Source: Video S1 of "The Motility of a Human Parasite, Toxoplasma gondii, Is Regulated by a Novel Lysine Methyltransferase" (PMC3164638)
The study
The authors delete the gene for AKMT, a lysine methyltransferase of the human parasite Toxoplasma gondii, and test what the protein does in the parasite's lytic cycle (invasion of a host cell, replication inside it, exit from it).

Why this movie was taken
It is a live comparison of three parasite lines growing inside human foreskin fibroblasts (HFF), where they live in parasitophorous vacuoles. Left: loxp_akmt knockin, the parental line, which has AKMT. Middle: Δakmt, the knockout. Right: flag-akmt complement, the knockout with FLAG-tagged AKMT put back. The calcium ionophore A23187, which raises calcium inside the parasite and is used as the stimulus in exit assays, was added at the beginning to a final 5 µM. Images are greyscale transmitted light (DIC-like) with no fluorescent marker, taken at 37°C. One frame per second; the printed clock (h:mm:ss) runs from 0:00:00 to 0:06:13. Scale bar 15 µm.

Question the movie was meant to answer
How do the parasites and their host cells look and behave over time after the ionophore, and does this differ between the three lines?

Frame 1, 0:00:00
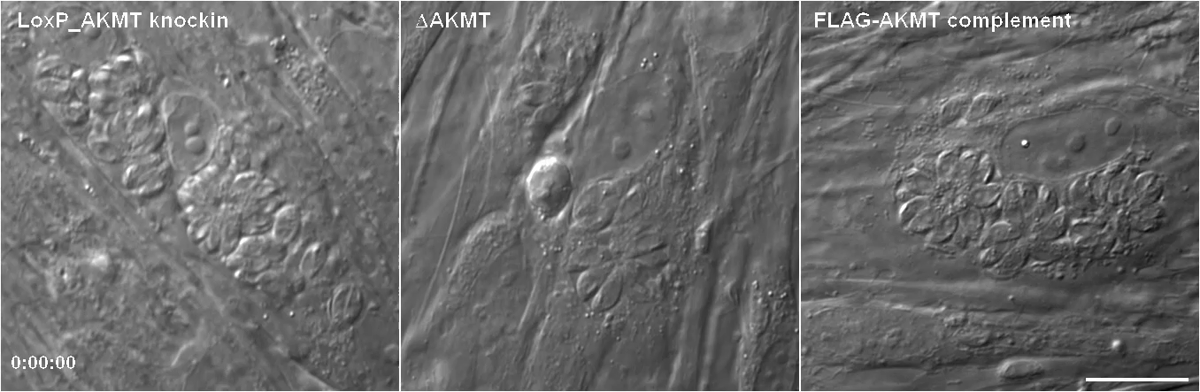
In all three cultures, Toxoplasma tachyzoites are still in the resting, intracellular phase of the lytic cycle. Each parasite that invades a fibroblast lives in a parasitophorous vacuole and divides by endodyogeny, building two daughters inside the mother. Progeny stay joined at their basal ends, which gives the petal-like rosettes seen here beside the host nuclei, with apical ends typically facing outward. The knockout forms a rosette too, so these parasites could invade and divide without AKMT, although one frame says nothing about their rate.

From other work, exit begins when parasite calcium rises: micronemes release adhesins and the pore-forming protein PLP1, the conoid extends, and actin–myosin motors beneath the plasma membrane drive gliding. PLP1 helps permeabilise the vacuole membrane, and moving parasites break out. A23187 bypasses the upstream cue by raising calcium directly, in the host as well. The experiment therefore asks whether parasites lacking AKMT can turn that signal into exit, and whether FLAG-AKMT restores the ability.

At time zero no response is evident. Parasites are plump and tightly packed within well-defined vacuole outlines, and the fibroblasts remain spread, with smooth nuclei, clear nucleoli and, most obviously around the complemented parasites, long fibrous bundles.

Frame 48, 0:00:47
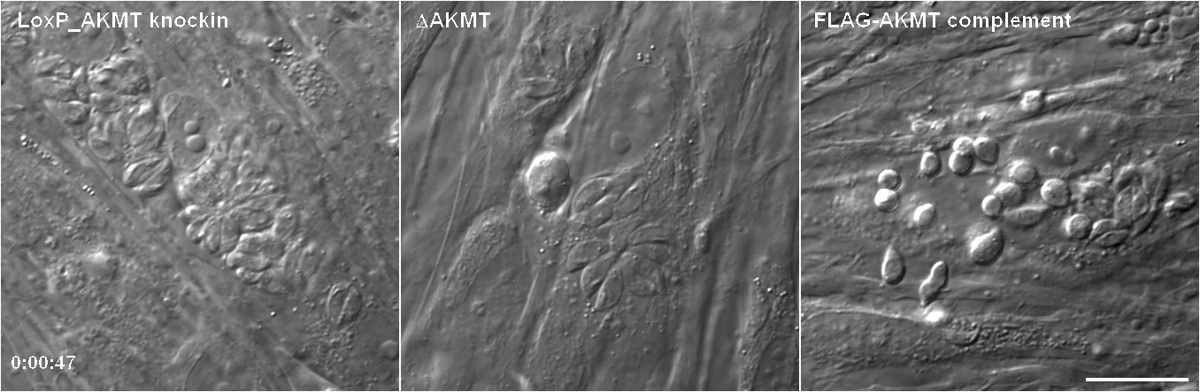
The complemented parasites have turned the calcium signal into exit, and they did so abruptly. Their large rosette held together for about 25 seconds, was breaking up by 31 seconds with one parasite already outside its outline, and had scattered by 39 seconds. A lag and then a burst suggests a threshold: probably adhesin and PLP1 secretion weakens the vacuole while the actin–myosin motors switch on. Many parasites now show round profiles, perhaps because they are tipped upright and seen end-on, though swelling is possible; a waisted one may be squeezing through a membrane. Some parasites beside the nucleus remain clustered, so release is not uniform, and the host nucleus has lost its crisp outline, hinting at host damage.

Knockout parasites stay in their rosette, with sharper outlines that partly reflect focus. Parental parasites also remain clustered, so the knockout's stillness cannot yet be blamed on missing AKMT.

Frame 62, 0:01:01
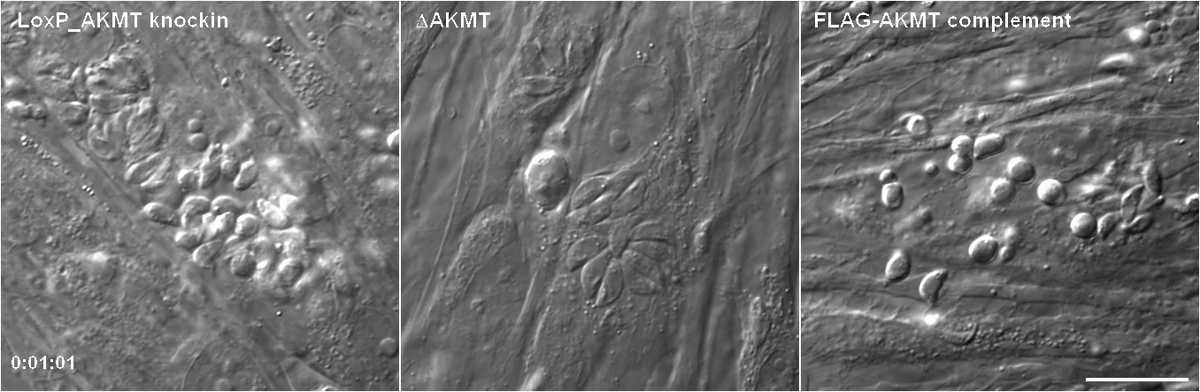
The parental parasites have now begun to exit too, so ionophore-triggered egress works in both lines that carry AKMT. Their large rosette loosens from about 49 to 52 seconds: packed outlines become distinct, rounded bodies, and by 59 seconds parasites are separating, with some blurred as they move above the focal plane. The nearby pair of parasites also loses its orderly arrangement and is no longer recognisable, while the cluster farther along the host cell largely holds. Each vacuole seems to cross its threshold separately, so the parental delay relative to the complement may be vacuole-to-vacuole variation.

In the complement, the cluster beside the nucleus is opening, and an elongated parasite travels outward along the host fibres, consistent with gliding. The waisted parasite has become a crescent, which fits bending or completed squeezing.

The knockout rosette still keeps its petal arrangement. With both controls responding, its stillness now points to a defect in activating motility or exit, though a longer delay remains possible.

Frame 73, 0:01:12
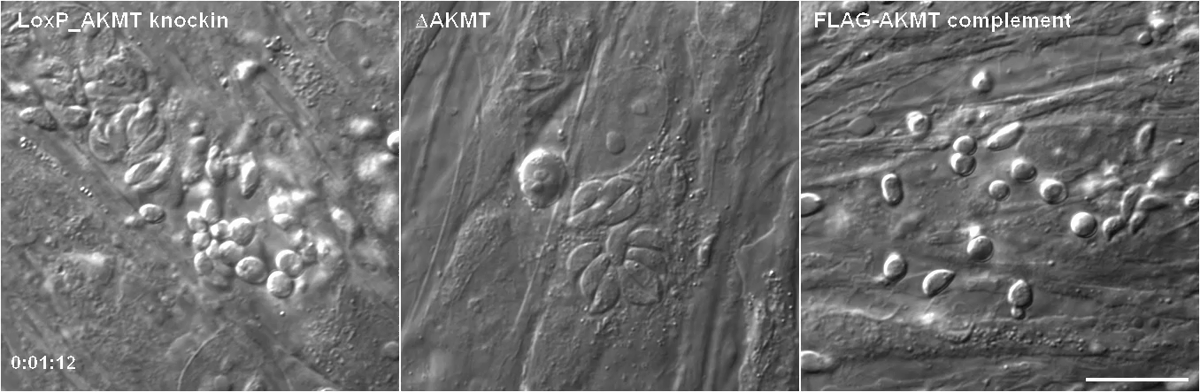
Motility now sets the two AKMT-bearing lines apart from the knockout, although exit is uneven even there. In the parental line, gaps open between parasites of the former rosette, and one stretches toward its margin, travelling several micrometres in roughly three seconds, fast enough for actin–myosin gliding rather than drift. Others remain nearby, with rounded profiles; end-on orientation or swelling still can't be separated. The farther cluster shows clearer crescent outlines but is not scattering.

In the complement, a parasite leaves its round neighbour's side within about five seconds, then stays put with a small knob at one end, perhaps a constricted tip or retained membrane. Several round parasites barely move, so release does not imply continuous gliding.

Knockout parasites remain grouped around a common centre, but the cell holding them is changing. From about 1:00 the tissue beside it shifts by more than 1 µm, the infected cell shows more granules, and the petals stand out more sharply, while detail in the fibroblast on the other side stays constant; focus alone therefore does not explain it. The host is probably losing tension and beginning to leak. None of the parasites has left, which strengthens the case for a motility or exit defect.

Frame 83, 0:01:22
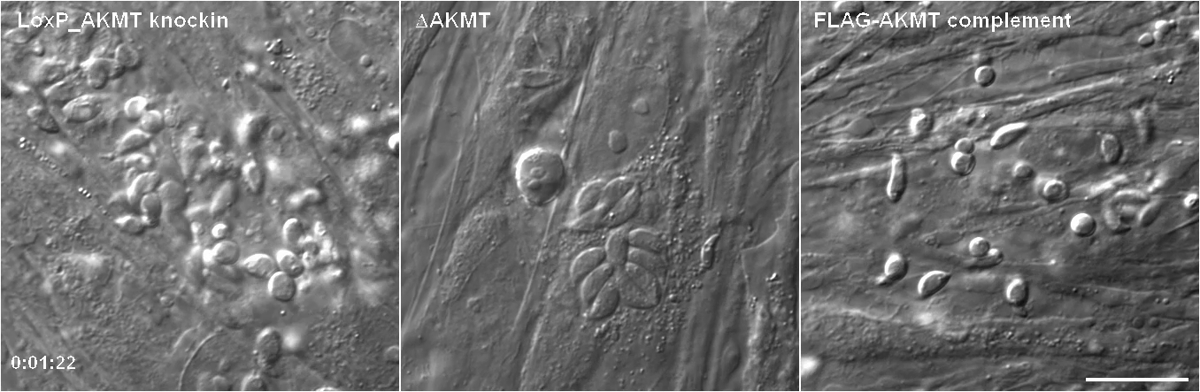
The parental parasites in the farther cluster have now crossed their own threshold, roughly half a minute after the first rosette loosened. Their crescent outlines remain grouped until about 1:17, lose order by 1:19 and are dispersed, many rounded, by 1:22. This supports the view that each vacuole responds separately, with a variable lag and then a rapid release. Parasites also keep leaving the first rosette; one appears at its edge around 1:17 and reaches the neighbouring host nucleus within seconds, consistent with gliding. Fine granular material among the stragglers may be residual body or vacuole debris.

In the complement, an oval parasite lengthens within about two seconds, and the knobbed one loses its knob; quick reversals favour tilting or active deformation over lasting swelling.

Knockout parasites hold their rosette while the host cell deteriorates around them. Between 1:00 and 1:20 visible host granules increase by about 40% and the petals gain about a fifth in contrast, with a neighbouring fibroblast unchanged. In other work, Δakmt parasites given ionophore lyse their host cell yet keep their arrangement (PMC9436145), so this is probably the onset of lysis. The parasites seem to have answered the calcium signal, but none travels away.

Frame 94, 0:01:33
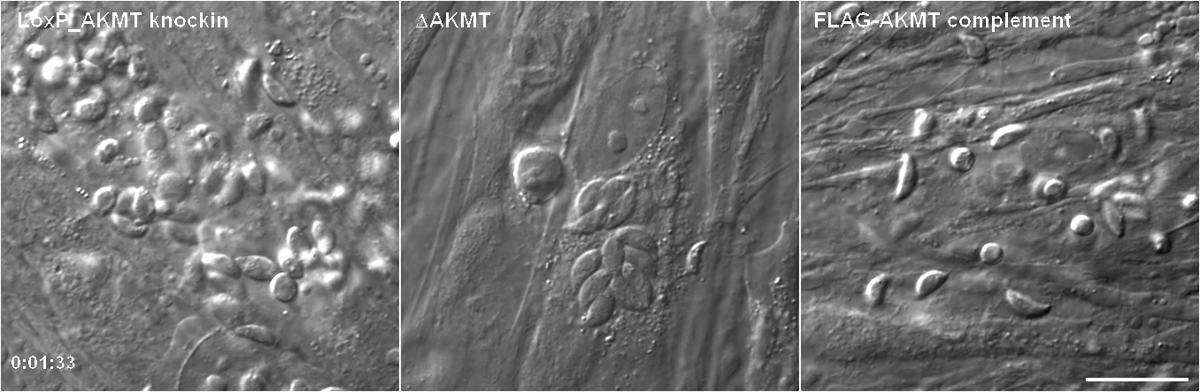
AKMT-bearing parasites remain motile, but in short, uneven episodes. In the complement, an oval parasite holds position until 1:31, then by 1:33 has shifted slightly and become a crescent about 7 µm long, the full length of a tachyzoite. Round neighbours measure about 3 µm, close to a tachyzoite's width, so many are probably upright and seen end-on. In other studies, tachyzoites alternate gliding with upright twirling; spinning itself cannot be resolved here. The cluster beside the nucleus also fans open.

Parental parasites from the farther cluster bend around one another, forming an arched group by 1:28 that separates into rounded bodies by 1:33. Another parental parasite repositions along the edge of the neighbouring host nucleus, and granular remnants stay behind.

The knockout rosette has been carried nearly 2 µm away from its host nucleus since 1:00 and its petals overlap more, as expected if the host cell is yielding around passive parasites; weak parasite movement cannot be excluded. None escapes. The contrast is therefore in productive displacement. The sharper petals and granular host suggest that the knockout can still damage its host, probably by secretion, and fails later, at motility, though membrane leakage is not measured here.

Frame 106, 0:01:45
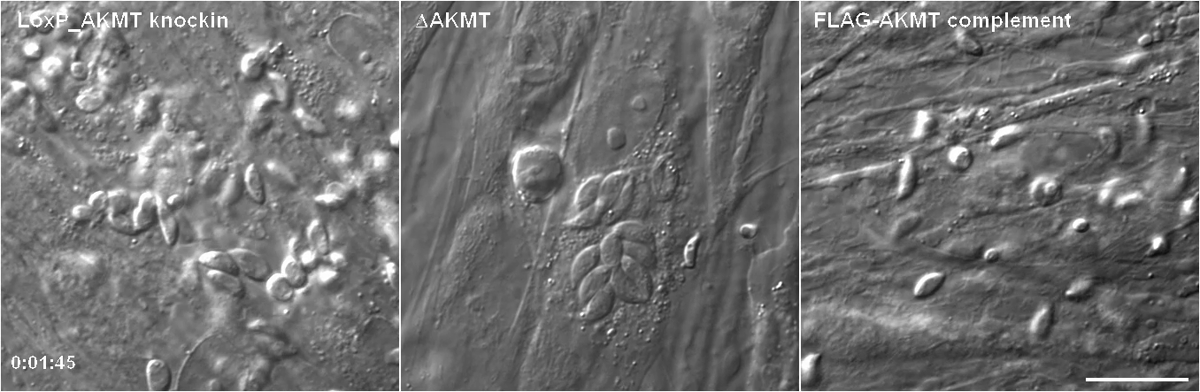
The AKMT-bearing parasites are still dispersing, each switching on its own between holding still and moving. In the complement, one parasite leaves the cluster beside the nucleus by about 1:37 and has travelled roughly 10 µm by 1:45. That is near 1 µm/s, within the gliding range reported for tachyzoites. The full-length crescent barely moves until 1:41, then swings nearly a right angle within two seconds. This turn probably reflects renewed motor activity against an uneven grip on the substrate. Several neighbours stay put, so ionophore exposure does not drive uninterrupted gliding.

Parental parasites thin out around the former rosette, while one moves along the neighbouring nucleus and another arrives there. In a persistent clump, a spindle-shaped parasite shifts over its neighbour by 1:45.

In the knockout's host, both parasite groups slide about 1 µm back toward the nucleus from 1:36, most quickly between 1:39 and 1:43, and the nucleus itself shifts the same way. The parasites are being carried as the host cell contracts or settles, not moving themselves, and both groups keep their petal arrangement. A small round body appears some distance away by 1:37, but no petal is lost, so it is not evidence of exit.

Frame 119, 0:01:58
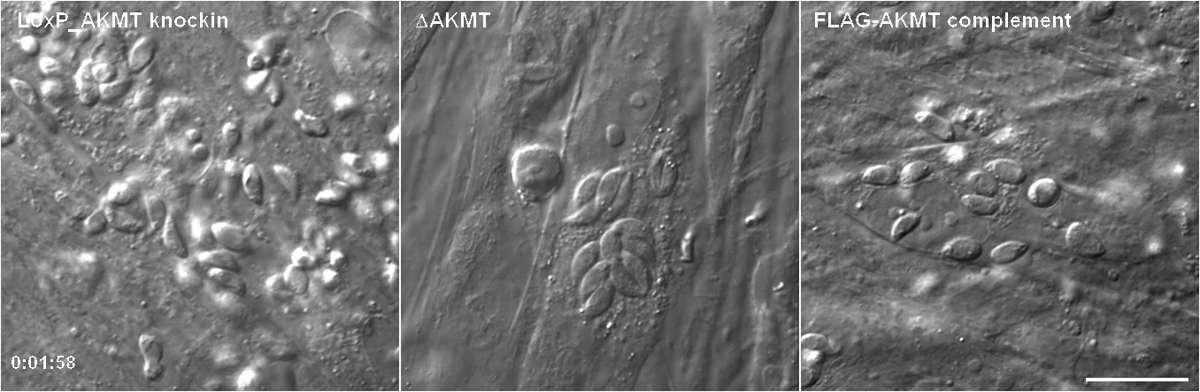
The AKMT-bearing parasites keep moving by brief repositioning, including in depth. In the parental clump, one parasite swings away from its neighbours within about two seconds and leaves the focal plane by 1:49, while two crescents beside it hardly move. A crescent below slides away over a few seconds, consistent with gliding. Another parental parasite, oval until 1:52, becomes waisted by 1:54 and stays so at 1:58. It may be squeezing through a membrane, either leaving a host cell or entering one, though tilting could mimic this.

In the complement, focus shifts between 1:52 and 1:56, revealing full-bodied oval parasites within a curved boundary, perhaps a host cell edge. These have not newly gathered; their presence shows that parasites are spread through depth, and that disappearance from one plane need not mean departure.

Both knockout groups remain together. Slight petal overlap at 1:58 coincides with refocusing, so there is still no evidence of productive motility.

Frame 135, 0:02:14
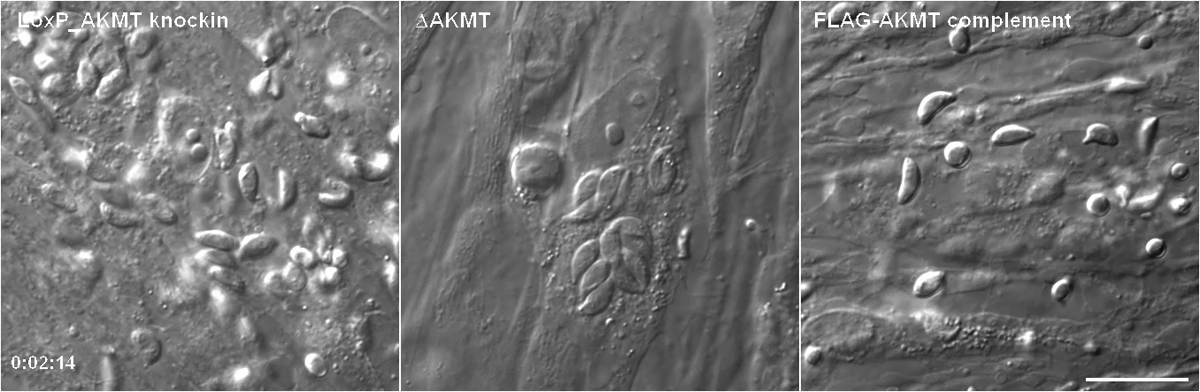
The parental parasites are now mostly turning and settling against one another rather than dispersing. One at the edge of the persistent clump appears to swing through nearly a right angle by 2:03, then rests alongside two almost motionless neighbours. A nearby oval parasite becomes crescent-shaped by 2:01, oval again by 2:06, and slides into contact with them by 2:14. Such reversals fit rolling or brief motor activity in a curved cell. The waisted parasite loses its constriction between about 2:06 and 2:09 and becomes curled, consistent with completed squeezing or a change in tilt; its position inside or outside a cell remains unclear.

In the complement, the ovals barely move until 2:06. The scene then changes largely through refocusing, revealing well-separated crescents and rounds at another depth, so widespread dispersal is confirmed rather than newly triggered.

Knockout parasites keep both petal groups. A smooth outline beside them encloses two round bodies, probably the host nucleus and its nucleoli, not escaped parasites.

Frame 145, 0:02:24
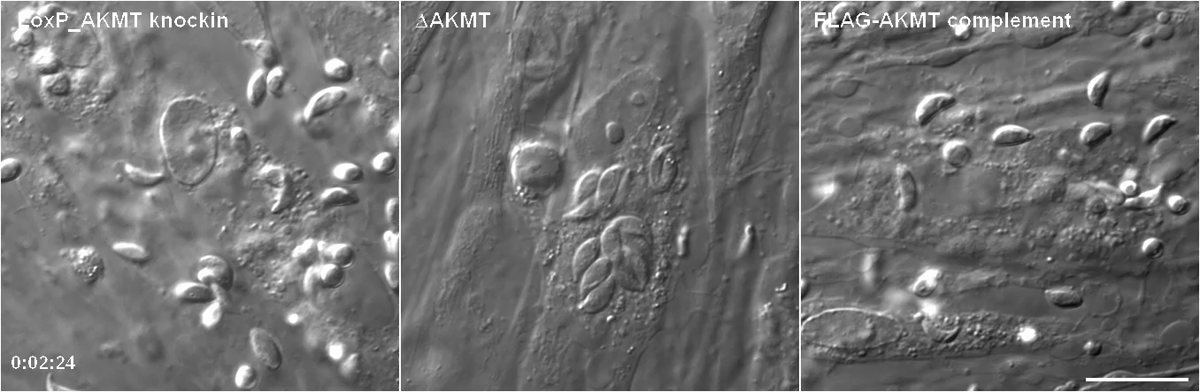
The AKMT-bearing parasites keep turning in place, a motion distinct from travel. In the complement, a parasite that looks round at 2:14 lengthens by 2:16, then pivots over nearly the same spot until it lies almost at right angles by 2:24. This reversal supports the end-on explanation for round profiles over swelling, and fits a tachyzoite anchored near one end while its motors tip the body.

In the parental line, an oval parasite tilts at 2:17, meets a stationary crescent by 2:21 and curls against it; contact looks incidental. Refocusing then reveals a complete host nuclear outline beside abundant coarse granules, so the nucleus persists, although the surrounding cytoplasm may be damaged. The clump's radiating arrangement at 2:24 is probably another depth, not reassembly.

Both knockout rosettes remain intact. The small body away from them lengthens into a comma by 2:22, possibly a stray parasite tipping or loose debris; no petal has left to supply it.

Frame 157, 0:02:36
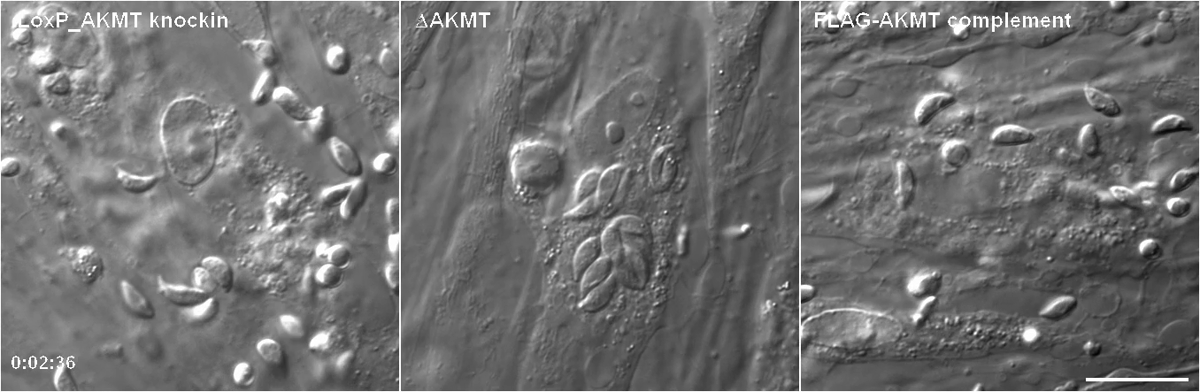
The AKMT-bearing parasites are alternating between rest and sudden bursts, with neighbours switching independently. In the parental clump, a spindle-shaped parasite lies flat at the edge at 2:26 and is gone from that spot by 2:28, while its neighbours stay. A bright, round parasite there lengthens into a crescent by about 2:32, another case of an end-on cell tipping over. Two rounded parasites nearby barely move throughout, so the drive is not synchronous despite a shared calcium stimulus. Farther out, several parental parasites come to lie nearly end to end by 2:34; perhaps they follow the same host edge, though chance contact is possible.

In the complement, a crescent holds still until 2:30, then pivots through a large angle by 2:34, and the parasite beside it also reorients.

The knockout petals keep their arrangement. The small comma-shaped body swings roughly sideways by 2:36 with little displacement; it is shorter than a full-length tachyzoite, so passive tumbling, debris or a tilted stray parasite all remain possible.

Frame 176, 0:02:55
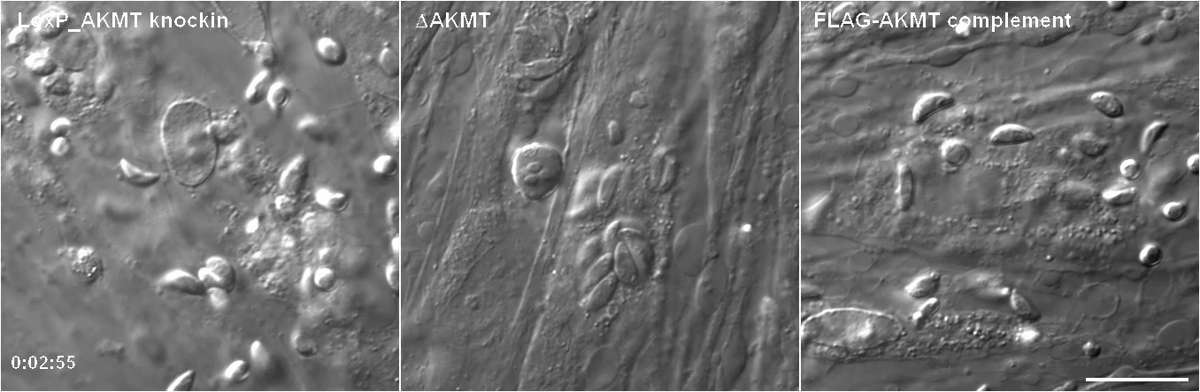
The AKMT-bearing parasites still switch between rest and movement one at a time, and elongated cells can be as idle as round ones. In the complement, two crescents, a round parasite and a slender upright one hardly move for the whole interval. Meanwhile, an oval beside the lower host cell's granular cytoplasm shifts about 5 µm, turning steeply by 2:49, and a stretched group farther along separates into round and oval bodies by 2:46. Calcium may still be permissive, with uneven adhesion or motor activity deciding which cells move.

In the parental line, two spindle-shaped parasites join end to end by 2:42 and fold around each other by 2:46. Paired round parasites stay still until about 2:49, then one leaves the plane by 2:55. Another parasite appears beside the granular remnants near the nucleus, its route unclear.

The knockout rosettes remain in place; blurred upper petals at 2:55 coincide with refocusing. Around them several smooth discs about 3–6 µm across have appeared by 2:45, probably blebs of injured host membrane. Similar discs lie in the complemented culture, so blebbing is not specific to the knockout. The small comma-shaped body shortens to a dot almost on the spot, so it has tipped without travelling.

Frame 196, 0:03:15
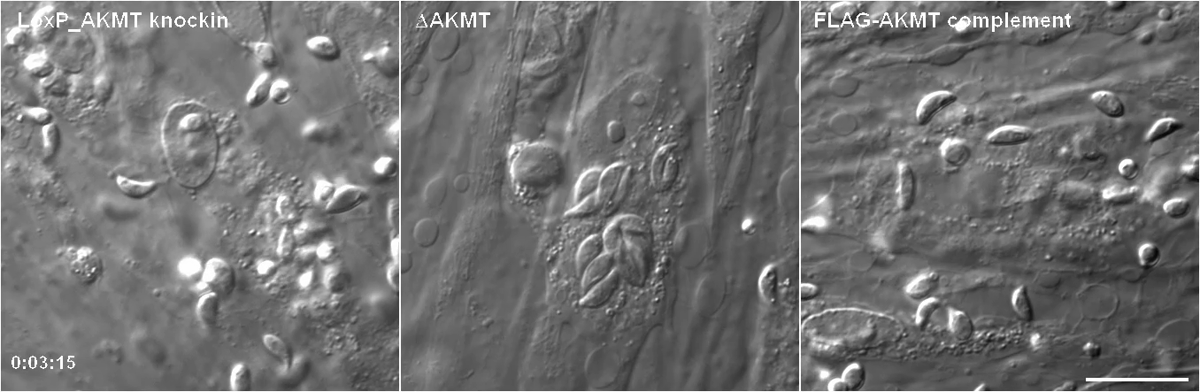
The AKMT-bearing parasites pivot around anchored ends, but they can also let go. In the parental line, a large rounded body, perhaps an upright parasite, stays put as a hub. The spindle-shaped parasite against it lies flat until 2:58, curls, pulls free by 3:01 and is about 8 µm away by 3:02, near the top speed reported for tachyzoites (PMC3906025); a body back at the hub by 3:07 may be the same cell returning. A second parasite flattens against the hub in its place. Another parasite-sized body slides over the host nucleus within about two seconds by 3:11 and stops there, its depth unresolved. Near the granular remnants, two parasites open into a V by 3:08; one then tips round.

In the complement, parasites beside the lower host nucleus bend and reorient between 3:05 and 3:15, while several central ones stay idle.

Sharper focus shows the knockout petals still paired and ordered among coarse host granules. A parasite-sized oval arrives at the field's edge by 3:08, then stays. It did not come from these rosettes; drift or an unseen vacuole's release are both possible, so wholly absent exit cannot be claimed.

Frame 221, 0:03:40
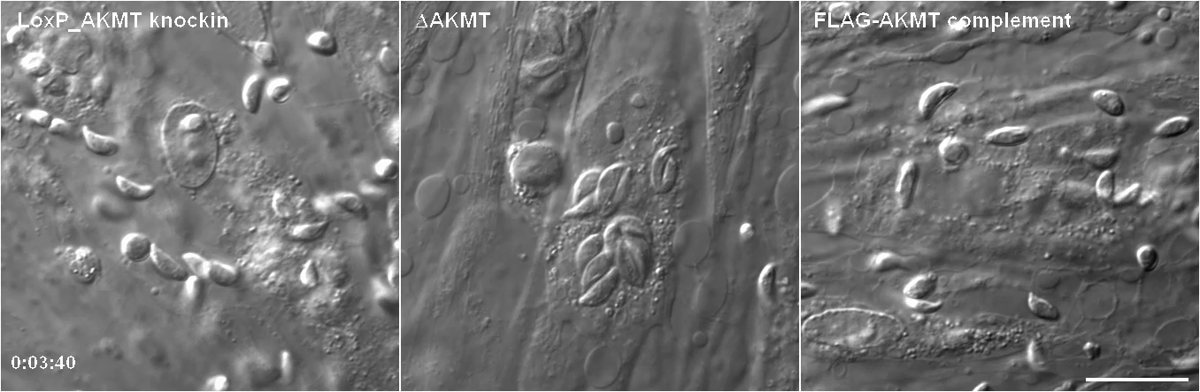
The parental hub is now coming apart into individual, tipping parasites, which supports the upright reading of its large rounded body. A crescent swings out beside it at 3:19 and lies flat by 3:23. The rounded body itself becomes an ordinary oval by 3:28, leaving several tachyzoites radiating from one contact point, probably stuck end to end or gripping the same spot. The persistent clump thins between about 3:23 and 3:32, uncovering granular material that is probably residual vacuole and host debris. Near the other vacuole remnants, three parasites fall into a line within about four seconds after 3:36, perhaps following a host edge.

In the complement, two neighbours cross by 3:28 and open into a V by 3:40, while the central crescent, ovals and round cell stay idle.

The knockout petals keep the same positions for 25 seconds in nearly steady focus. They are neither gliding nor pivoting, and the displacement that accompanied the host cell's injury has almost stopped.

